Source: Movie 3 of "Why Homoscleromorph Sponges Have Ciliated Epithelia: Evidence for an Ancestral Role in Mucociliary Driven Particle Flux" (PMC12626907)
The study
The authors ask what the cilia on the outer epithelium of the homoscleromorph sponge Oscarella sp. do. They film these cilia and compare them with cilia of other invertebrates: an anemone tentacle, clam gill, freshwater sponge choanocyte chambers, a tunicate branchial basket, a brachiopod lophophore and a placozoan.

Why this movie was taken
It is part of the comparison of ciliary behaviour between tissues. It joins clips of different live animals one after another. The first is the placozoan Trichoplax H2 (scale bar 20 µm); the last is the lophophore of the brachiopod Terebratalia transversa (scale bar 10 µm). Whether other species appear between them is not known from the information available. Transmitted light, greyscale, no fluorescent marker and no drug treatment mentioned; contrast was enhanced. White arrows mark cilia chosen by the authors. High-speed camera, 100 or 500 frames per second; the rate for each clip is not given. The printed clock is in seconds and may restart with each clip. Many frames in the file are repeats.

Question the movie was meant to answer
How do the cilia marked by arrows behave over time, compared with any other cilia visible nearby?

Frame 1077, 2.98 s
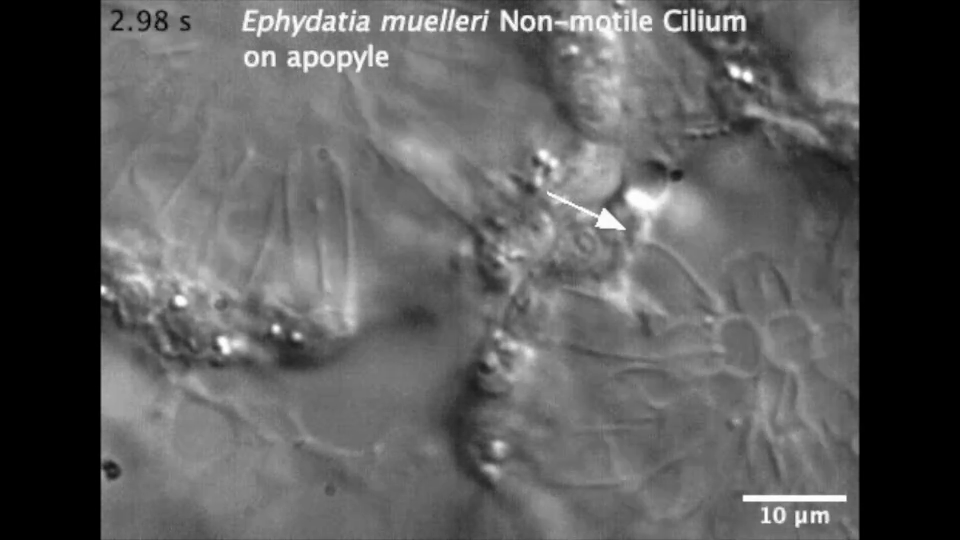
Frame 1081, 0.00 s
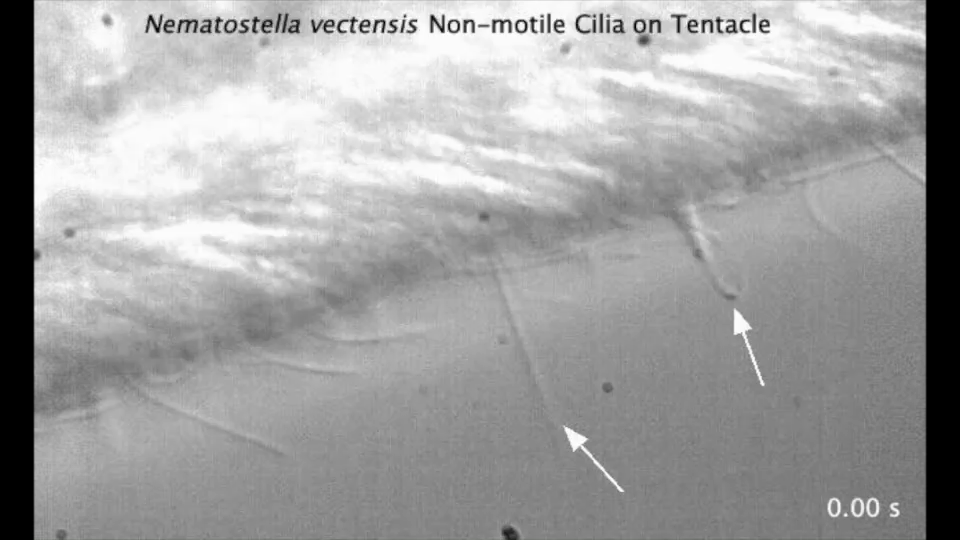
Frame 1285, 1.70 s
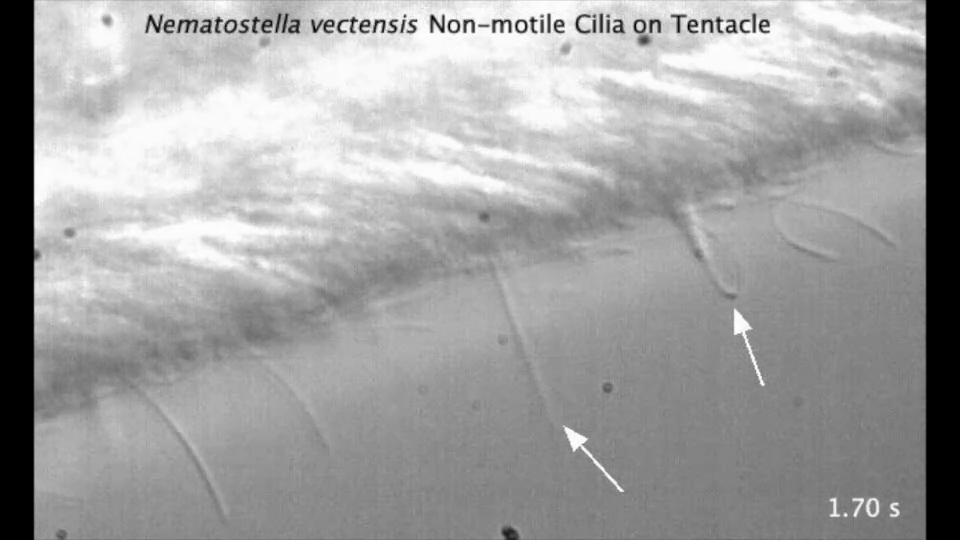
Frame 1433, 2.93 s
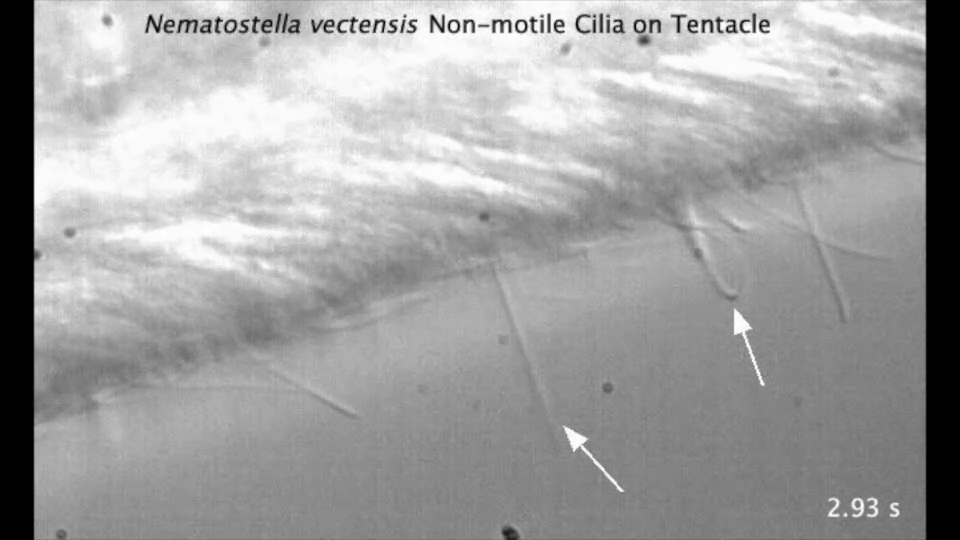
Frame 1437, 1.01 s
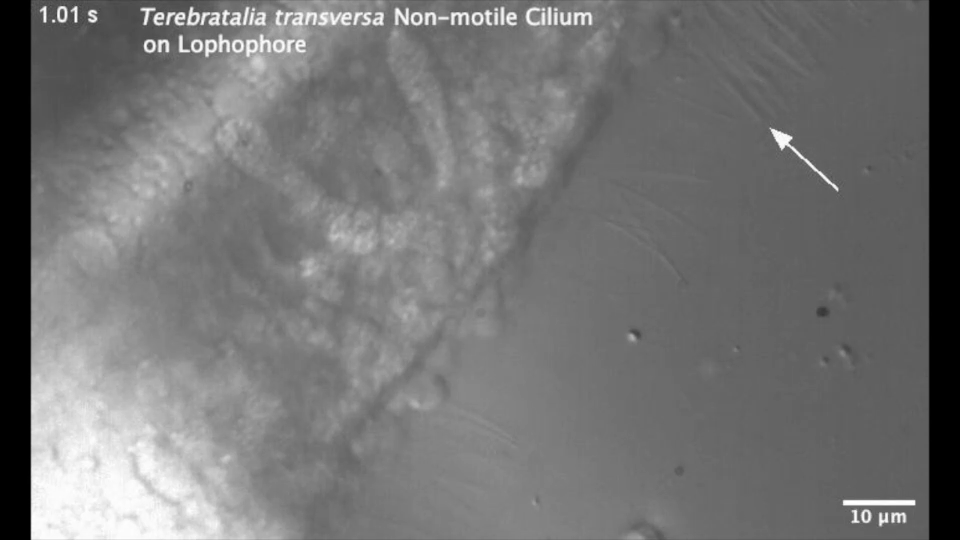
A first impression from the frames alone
A structure labelled non-motile tilts once and recovers, while its loop closes and springs open. Seen: the thick shaft holds its pose for most of the clip, but at about 1.15-1.30 s it straightens and tilts toward the long arrowed cilium while its loop closes. By 1.35 s the loop is open again and wider than before. The long arrowed cilium does not move with it, so whole-field drift is unlikely. Inference: a moving strand nearby probably pushed it, and the quick return suggests an elastic structure. A rare active flick is not excluded. Either way, 'non-motile' here means 'not beating', and a compliant shaft that springs back is what a mechanosensor would need.

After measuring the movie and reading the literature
A still anemone cilium bends once near its tip
On one sea anemone tentacle, the tip of a hooked hair labelled non-motile is pushed aside once in three seconds, just as a beating neighbour sweeps across it, while its thick base stays put and the tip returns to its old place.

This rests on one event in one structure in one recording of about 2.9 seconds. Movie 2 shows the same recording, so it helps the tracking but does not repeat the result. Touch, passivity, elasticity and identity could not be tested.

The authors mark a short, thick, hooked structure on the Nematostella tentacle as a non-motile cilium. It does not beat regularly, but its tip is displaced once. The tip's dark spot swings by 18 degrees at frame 1225, against a resting scatter of 0.75 degree, and returns by 1240-1243 with a small overshoot. A second measure, the sideways shift of the shaft itself, confirms the event but gives about half the size: up to 6 pixels near the tip, peaking at 1228. Tissue and dirt barely move, and the peak precedes a frame with missing image data.

The first reader's 'shaft tilts' is therefore too strong. The thick lower half stays within about a pixel; bending begins well beyond the mid-shaft spot. This also overturned my first idea of a hinge at that spot. The loop does vanish and reopen wider. When it vanishes, a straight strand appears to the left of the shaft. I read this as one bent-back cilium whose free limb was flipped across, though the strand could belong to the neighbour.

A neighbouring motile cilium is the likely cause, at about 70%. It closes on the loop during 1201-1219, reaches the shaft at 1222, and the tip is displaced one sample later; a strand leaves as the loop is widest. That is one bend for one sweep reaching the distal part. Strands that stay clear give no bend. Against a simple rule, strands overlapping the thick base at 1429-1435 also give none, and a faint lean precedes visible overlap. Flow or an active flick remains possible at 25 ms sampling. 'Springs back' is only partly supported: the fast return may be driven, and only the slower settling looks like recoil.

The proportions suit an anemone hair bundle or ciliary cone, and Figure 4E shows rosettes and hooked cilia, but the place of bending is not what a stiff collar predicts, and there is no scale bar. A discharged stinging thread fits less well.

The passages read in the paper call such cilia straight or bent and not beating; no figure or supplement viewed shows the event. Bending and slow return are known for primary cilia, and deflection excites anemone bundles. What is left is one apparent case of a still cilium pushed by a beating neighbour, which the original high-speed film could test.

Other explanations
1. Flow from the neighbour without touch (about 12%). For: weak lean at 1207-1219 before visible overlap. Against: the long arrowed cilium moves 1.3 px or less at 1222-1231, but it is about 200 px away, so this is weak; the limb changes side within one sample.
2. Active flick or rare beat of the hooked cilium (about 13%). For: the limb swings left and right once, like one beat; beats on this tentacle are infrequent and irregular in the paper. Against: coincides with one neighbour's approach and departure; no second event in 2.9 s. Not excluded at 25 ms.
3. The left strand at 1225 is the neighbour's own end, not the flipped limb (a variant of the leading account). For: bright and thick. Against: it meets the tip as the right limb vanishes. Unresolved; if true, the free-ended hook is unproven.
4. On identity: discharged stinging thread (about 10%). For: thick base and thin thread. Against: spiny bases 20-25 or 30-40 um, which would make neighbouring cilia about 75 um or more, against a mean of 15 um in the paper. No scale bar.
5. Drift, focus, splice or dropout (under 2%). Against: still tissue and dirt, continuous clock, two independent measures agree, peak before the dropout.

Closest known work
Nearest: PMC3555858 (opened in full): primary cilia under flow bend smoothly, rigidly or in a hinged pattern, then slowly return, sometimes with overcorrection. Same kind of behaviour; different cells, and applied flow.
PMC3899209 (passages opened): anemone hair bundles deflected 90 degrees by 45 ms jets give about 32 pA. Same kind of organ (if identity is right); stimulus is a pipette, not a neighbour.
PMC8846589 (passages opened): structure and sizes of N. vectensis hair cells; no neighbour collision in the passages read.
PMC3145756 (passages opened): nematocyst sizes, for rival 4.
PMC12626907 (source, passages opened): calls the structure non-motile; no deflection reported.
PMC7250568 (abstract only): Nematostella nematocytes filter out water turbulence.
Left as new: one filmed case in which a beating cilium appears to deflect a still one on the same tentacle. Searches for such collisions found none, but cover only titles and abstracts of open papers.

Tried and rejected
- Template matching of the tip in Movie 3 locked on to wrong features near the white arrow; replaced by spot tracking and then checked by cross-profile shifts.
- My first reading of an 18-degree bend hinged at the mid-shaft spot failed that check: profile bend about 9-10 degrees, starting about 20 px further out.
- Movie 2 as an independent repeat: rejected, same frames and same dropout.
- A nearby-motion score does not separate the event: frames 1171-1174 and 1429-1435 score up to 9.8 with an angle change within 1.2 deg.
- Fitting 1225-1243 as elastic recoil: rejected, it overshoots as the neighbour returns. The 0.12 s constant comes from the spot angle, which is sensitive to tip shape.
- Conversion to micrometres: rejected, no scale bar.

